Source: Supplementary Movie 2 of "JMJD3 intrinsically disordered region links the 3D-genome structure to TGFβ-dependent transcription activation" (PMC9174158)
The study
The authors study JMJD3, a histone demethylase and coactivator of the TGFβ pathway in mouse neural stem cells. They ask how it acts on chromatin and gene activation, and use cultured human HEK293T cells to examine the physical behaviour of the protein in the nucleus.

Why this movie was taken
It is one of two fluorescence recovery after photobleaching (FRAP) movies. Live cells express JMJD3 fused to mEGFP; here the protein is overexpressed at high level (the exact plasmid dose for this movie is not stated; the standard FRAP experiment used 0.05 µg). Brightness reports the amount of mEGFP-JMJD3; the colours appear to be an intensity scale, dark blue low to yellow high. The white circle probably marks the bleached spot, though no label says so. Single panel, confocal. By the methods, 5 images precede the bleach, and images are 1 s apart; pixel size 140 nm if the file was not resized. No clock or scale bar.

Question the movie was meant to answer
After bleaching one spot of highly expressed mEGFP-JMJD3, does its fluorescence return, how much and how fast?

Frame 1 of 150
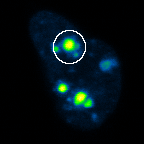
JMJD3 is a chromatin enzyme that removes methyl groups from histone H3 lysine 27, relieving a repressive mark, and it also acts as a coactivator. It carries long, poorly structured regions, and proteins of this type can gather through many weak contacts into dense nuclear bodies without a membrane. In this human cell, overexpressed mEGFP-JMJD3 is split between two pools: a faint, diffuse one that fills what is probably a single lobed nucleus, and several compact foci where the protein is much more concentrated. The foci differ in size and brightness. Some are rounded, as cohesive droplets would be, and two of the brightest lie touching, but a still image cannot show whether they are fusing, or whether the bodies are liquid, gel-like or solid aggregates.

Bleaching will test that by asking whether molecules exchange. The circle encloses one large focus, its smaller satellites and some surrounding nucleoplasm. If all of this is bleached, recovery would require unbleached JMJD3 to arrive from outside and enter the focus, rather than simply mix within it, and the dim diffuse pool may limit that supply. For now the circled focus is as bright as its best neighbours, so this is the state before bleaching.

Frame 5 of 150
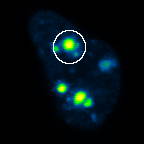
The JMJD3 bodies hold steady over these roughly four seconds. Each keeps its size, brightness and place relative to the others, and the circled focus has not been bleached. Apart from a very slight shared shift of the nucleus, nothing exceeds frame-to-frame flicker. Routine imaging is therefore costing little mEGFP signal, so a sudden loss in the circle could be credited to the bleach pulse. The cores of the brightest bodies sit at the top of the intensity scale, so small losses there would be hidden; the dimmer bodies are the better test, and they are steady too.

A constant brightness does not mean the molecules are stationary: JMJD3 could be entering and leaving each body at equal rates, or be locked in place, and both would look like this.

The touching pair stays as two bodies with a dimmer seam between them. Four seconds says little about their material: inside nuclei the surrounding chromatin can hold fusion back, and liquid nucleoli in human cells take hours to merge fully (PMC6879204). The two may also merely overlap in depth.

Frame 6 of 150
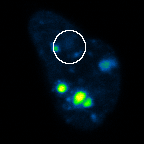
The bleach pulse has destroyed the mEGFP fluorescence of the large JMJD3 focus, which within one frame falls to a faint haze barely above the nucleoplasm. The protein is probably still there, only dark: had the body dissolved, its signal should have spread into the surroundings, and no such rise is visible.

The damage is uneven. The small body against the large focus is lost and the satellite just beyond it is dimmed but visible, while the one at the circle's edge keeps most of its signal. The effective bleach is therefore stronger centrally, and my idea that the whole circle might be bleached needs correcting: surviving satellites could supply some JMJD3 locally.

Foci outside the circle are essentially unchanged, so they serve as controls and show no rapid draining. The residual haze could be unbleached molecules, out-of-focus light or the first arrivals; this frame sets the baseline for recovery.

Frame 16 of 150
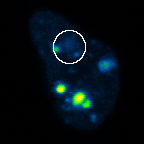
Unbleached JMJD3 is probably beginning to enter the darkened body at once, but only a little: in about 10 s the signal above nucleoplasm rises from roughly 7% to 13% of its former level. These percentages are upper limits, because the pre-bleach core sat at the top of the intensity scale. The gain comes fastest in the first few seconds, and part of that early step could be mEGFP returning from a reversible dark state, which switches over seconds (PMC4169462), rather than new protein. It stays where the focus was, which supports the view that the body survived the bleach and still holds JMJD3. The haze is broad, with no bright rim or gradient from the surviving satellites, so the entry route cannot be read yet.

Fast-exchanging nuclear bodies, such as Med15 foci, recover fully within about 10 s (PMC8597291). The small return here therefore suggests that JMJD3 is held by binding inside the bodies, or that little bright protein reaches it. The second looks less likely, because the diffuse pool in the circle was already nearly as bright as that outside in the first image after the pulse; either it refilled quickly or it was largely spared. The unbleached bodies show no clear loss.

The nucleus and its bodies shift slightly together toward the broad end, and the touching pair keeps its seam.

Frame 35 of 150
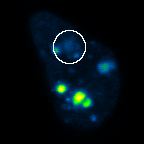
The darkened body is still regaining bright JMJD3 only slowly. About 30 s after the pulse its haze is stronger than at 10 s, at about 17% of the former level against 13%, and still far below the pre-bleach focus. The gain is gradual and spread across the old footprint, with no bright rim advancing inward. That would fit slow exchange with a dilute nucleoplasmic pool, with incoming molecules mixing or binding throughout the body, though at this signal level a shallow gradient could be missed.

The satellite at the circle's edge looks a little dimmer. It may be giving up JMJD3 locally, but a small focus could also drift out of the focal plane, so it is not proof of a donor. The large unbleached bodies remain bright, so most of their JMJD3 is not draining away.

The nucleus deforms slightly: its narrow end and the body on the far side shift toward the touching pair, whose smaller member moves a little the other way. The pair's seam persists and is, if anything, slightly deeper, so fusion is not under way. Half a minute is still too short to say whether the bodies are fluid.

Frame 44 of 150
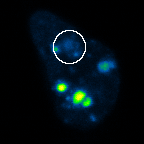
The darkened body goes on gaining bright JMJD3: in these nine seconds its signal rises from about 17% to 20% of the former level above nucleoplasm. That step is small and easily missed by eye, but it is at least as fast as in the preceding stretch, so exchange is slow and steady with no sign of a plateau. JMJD3 is probably held by its contacts inside the body and replaced only gradually. The far body, which was not bleached, brightens far less over the same time, so a focus change is unlikely to account for the whole gain.

The nucleus shifts slightly toward its narrow end, and most bodies, including the satellites inside the circle, move with it and largely keep their spacing. They are therefore probably carried by the nuclear interior rather than wandering on their own. The satellite at the circle's edge keeps its brightness within flicker. The large unbleached bodies stay bright, and the touching pair remains unfused.

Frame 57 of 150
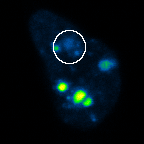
The darkened body takes up more bright JMJD3 at an unbroken pace: about 51 s after the pulse it stands near 24% of its former level above nucleoplasm, up from about 20% at 38 s. The unbleached far body stays almost level in this stretch, so refocusing is a poor explanation and genuine exchange the better one. The small body that had vanished against the large focus is also becoming visible again, which shows that the bleached neighbour kept its place and is refilling too.

The satellite at the circle's edge is slightly brighter, so its earlier dimming was more likely a change of focus than JMJD3 draining into its neighbour.

Most bodies, including the bleached one, again shift slightly together toward the narrow end, while the small faint body near the broad end changes outline and its brightest part lies farther the other way. The nucleus is probably deforming or tilting a little. The far body's side lobe now looks more tapered, which could be the same tilt rather than coalescence. The touching pair keeps its seam, which has deepened a little as the two centres move slightly apart.

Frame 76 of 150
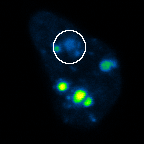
The darkened body is still gaining bright JMJD3 steadily: about 70 s after the pulse its haze is fuller and stands near 28% of the former level above nucleoplasm, up from about 24% at 51 s. The pace has barely changed since about 40 s, which fits slow continuous exchange, with most of the body's JMJD3 still dark and probably retained.

A small change of focus could contribute here. The unbleached far body also brightens over these 19 s, by about 8% against about 14% for the bleached one, while the satellite opposite the edge one blurs. These opposite changes look more like the nucleus tilting than JMJD3 passing between bodies. The satellite at the circle's edge shows no lasting loss.

The far body's side lobe is again set off by a notch, so its earlier tapering was not coalescence. The touching pair also keeps its seam after more than a minute, with the centres drifting slightly apart, so they are not merging. That fits cohesive, viscous or gel-like bodies, but also liquid ones held apart by chromatin, or two that merely overlap in depth.

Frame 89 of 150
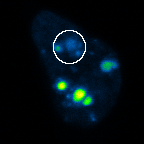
The darkened body almost stops gaining bright JMJD3 in these 13 seconds: about 83 s after the pulse its haze is at most 1% stronger than at 70 s and far below the pre-bleach focus. After more than half a minute of steady gain this is a clear slowing, which could mean that the exchangeable fraction is beginning to run out, or that a small focus change is offsetting further arrivals. The small bleached neighbour still brightens a little. The brightest unbleached bodies keep most of their signal, so general photobleaching is unlikely to be hiding a large recovery.

The nucleus moves more than the protein exchanges. Its narrow end and the bodies in the circle drift sideways, toward the far body's side, while the touching pair moves slightly toward the circle. This looks like a small rotation with some deformation, carrying the bodies along. The pair shifts together and keeps its seam, so being moved has not brought about fusion.

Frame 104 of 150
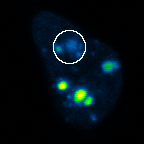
The darkened body resumes a modest gain of bright JMJD3: about 98 s after the pulse it stands near 32% of its former level above nucleoplasm, up from about 29% at 83 s, with most of the rise in the second half of this stretch. The earlier pause was therefore not a final plateau. Exchange continues at a lower average pace than in the first 70 s, while most JMJD3 is probably still retained. The far body changes by only about 1-2%, so focus is unlikely to explain the whole rise, and the brightest unbleached bodies show no clear loss.

The satellite at the circle's edge looks slightly dimmer while the one opposite holds steady. The edge satellite is too small to have supplied the large body's gain, and a change of focus is the likelier cause.

The nuclear interior first shifts slightly toward the narrow end, then back, and ends displaced toward the far body's side. That body and the nuclear border beside it move most, which suggests mild stretching or rotation. The touching pair is carried along with its seam intact.

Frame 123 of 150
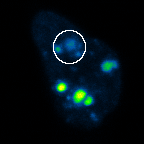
The darkened body keeps exchanging, but slowly: about 117 s after the pulse it stands near 34% of its former level above nucleoplasm, up from about 32% at 98 s, with the centre slightly brighter. The pace is now less than half of that before 70 s. A slowing return at this low level favours a minor exchangeable fraction beside JMJD3 that is mostly retained, though it has not yet stopped. The larger touching body dims by a few percent while its smaller partner and the isolated round body hold steady, so this looks like a local focus change rather than JMJD3 draining toward the bleached site.

The nucleus partly reverses its earlier shift: the far body, the nuclear border beside it and the bodies in the circle move back together. The isolated round body also moves gradually toward the broad end, a slightly different path that suggests deformation as well as rotation. The larger touching body shifts slightly while its partner barely moves, and their seam stays intact, so they still behave as separate, cohesive bodies.

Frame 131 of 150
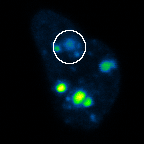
The darkened body takes up very little more bright JMJD3 in these eight seconds: about 125 s after the pulse it stands near 35% of its former level above nucleoplasm, against about 34% at 117 s. The return is approaching a plateau while most of the signal is still missing, so most JMJD3 is probably retained, with scarce nucleoplasmic supply as a weaker alternative.

The nucleus changes shape gradually. Its narrow end extends outward and the touching pair and faint body move toward the broad end, while the far body and its neighbouring border move inward. This looks like mild lengthening and narrowing, probably driven by forces on the nucleus, with the bodies carried passively. The bleached body and its satellites move together, bringing the outer satellite toward the circle's edge, so a measurement from the fixed circle could lose some signal without any JMJD3 leaving.

The far body's side lobe dims slightly, more likely from a change of focus than from exchange. The pair moves as a unit and remains unfused.

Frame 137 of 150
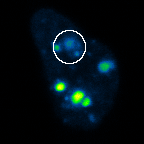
The darkened body still gains no clear bright JMJD3: about 131 s after the pulse its haze matches that at 125 s within flicker and stays far below the pre-bleach focus. The brightest unbleached bodies also keep their signal. This extends the near-plateau without separating retention inside the body from a scarce supply of bright protein.

The nucleus, by contrast, keeps moving. The touching pair, the far body and the nuclear border beside it drift gradually toward the isolated round body's side, while the bodies in the circle move slightly toward the narrow end. The large bodies keep nearly the same spacing, so this stretch looks more like a small rotation with a sideways shift than the continued lengthening I described last time. The bodies are probably embedded in, or confined by, surrounding chromatin that carries them along. The touching pair turns with the nucleus as a unit and keeps its seam.

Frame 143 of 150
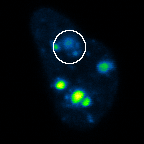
The darkened body still takes up no clear bright JMJD3: about 137 s after the pulse its haze is no stronger than at 131 s. The satellites inside the circle also keep their brightness. The near-plateau therefore holds, with retention and scarce supply still unseparated by this stretch.

The nucleus is deforming more than turning in this stretch. The isolated round body moves steadily toward the narrow end, the bleached body and its satellites drift outward toward the opposite border, and the far body and the border beside it move inward. The faint body near the broad end shifts outward and looks more stretched. Rotation alone would not produce these paths, so forces on the nucleus are probably reshaping it, carrying the bodies along. The touching pair barely moves and stays unfused, so the two remain distinct for more than two minutes side by side.

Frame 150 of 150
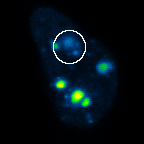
The darkened body ends the movie without regaining most of its bright JMJD3: about 144 s after the pulse it stands near a third of its former level above nucleoplasm, and it has been level or slightly falling since about 125 s. Over the whole recording, some three quarters of the return came in the first 70 s, followed by a slower climb to 125 s. A purely supply-limited body should keep filling, so the levelling favours a minor exchangeable fraction beside JMJD3 that is mostly held in place, as in a gel-like or solid body. The isolated round body dims and narrows slightly at the end, so a focus change may exaggerate this last flattening. The touching bodies keep their signal. Bleaching only half a body would test internal mixing directly. Strong overexpression may itself have promoted this state, so it need not describe JMJD3 at normal levels.

The narrow end of the nucleus and the bodies in the circle shift slightly outward together. The touching pair's seam becomes a little clearer as their centres move slightly apart, probably through a small turn, deformation or focus change, and the two never fuse.

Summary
Overexpressed mEGFP-JMJD3 is split between a dilute nuclear pool and dense bodies, probably held together by many weak contacts. The bodies were stable for the five frames before the bleach. At frame 6 the pulse darkened the large circled body and the small one against it and dimmed the other satellites unevenly, with no visible spread of signal. Bright JMJD3 then returned slowly. Relative to its pre-bleach level above nucleoplasm, the body stood at about 7% just after the pulse, 17% at 30 s, 28% at 70 s and 35% at 125 s, then stayed level or fell slightly to the end. The gain was steady from 30 to 70 s, paused, resumed at less than half the pace, and stopped in the last 20 s. The small bleached neighbour refilled too. Most unbleached bodies changed by only a few percent, while the far body brightened. The nucleus shifted and deformed throughout, carrying the bodies along, and the touching pair never fused.

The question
Fluorescence returns, but slowly and only in part: at most about 30% of the lost signal within 144 s, and over 70% is still missing. Frame 1 gives the starting level, frame 6 the loss, frames 35, 76 and 131 the gradual return, and frame 150 the end. A single-exponential description gives a half-time of roughly 45-55 s toward about a third of the lost signal. These fractions are upper limits, because the pre-bleach core was at the top of the intensity scale, and focus changes may contribute: the far body gained about 20% over the same time, yet the bleached body more than doubled. In the study's companion movie a punctum regains half its lost signal in under 10 s and nearly all by about 30 s, but it is smaller, in a nucleus with a brighter diffuse pool, so the two are not strictly matched. The authors describe the present movie as aggregation with reduced mobility. The movie itself shows reduced exchange; it does not distinguish a gel from a solid aggregate. Limited supply looks less likely than retention, because the diffuse pool around the body was at nearly normal brightness in the first image after the pulse and the return levelled off, but it is not excluded. Because nearly the whole body was bleached, internal mixing was not tested.

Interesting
The touching bodies stay separate for about two and a half minutes, their seam deepening and their centres moving slightly apart overall. This could mean viscous, gel-like or solid material, a barrier, or overlap in depth. It is weak evidence against fluidity, since liquid nucleoli in human cells take hours to merge (PMC6879204). I am confident they remain distinct, less so that they truly touch. Z-stacks, longer imaging and half-body bleaching would test this.

The far body brightens by about 20%, mostly between frames 35 and 128, while the smaller touching body is steady. It could be accumulating JMJD3, but nuclear tilt bringing it into focus is at least as likely. Confidence in growth is low; volumetric imaging of total intensity per body would decide.

The bodies follow the nucleus as it shifts and reshapes, largely keeping their spacing. They may be embedded in or confined by chromatin. I am fairly confident of the shared movement, but not of its cause. Tracking them beside labelled chromatin, with actin or microtubules disrupted or chromatin decompacted, would test this.

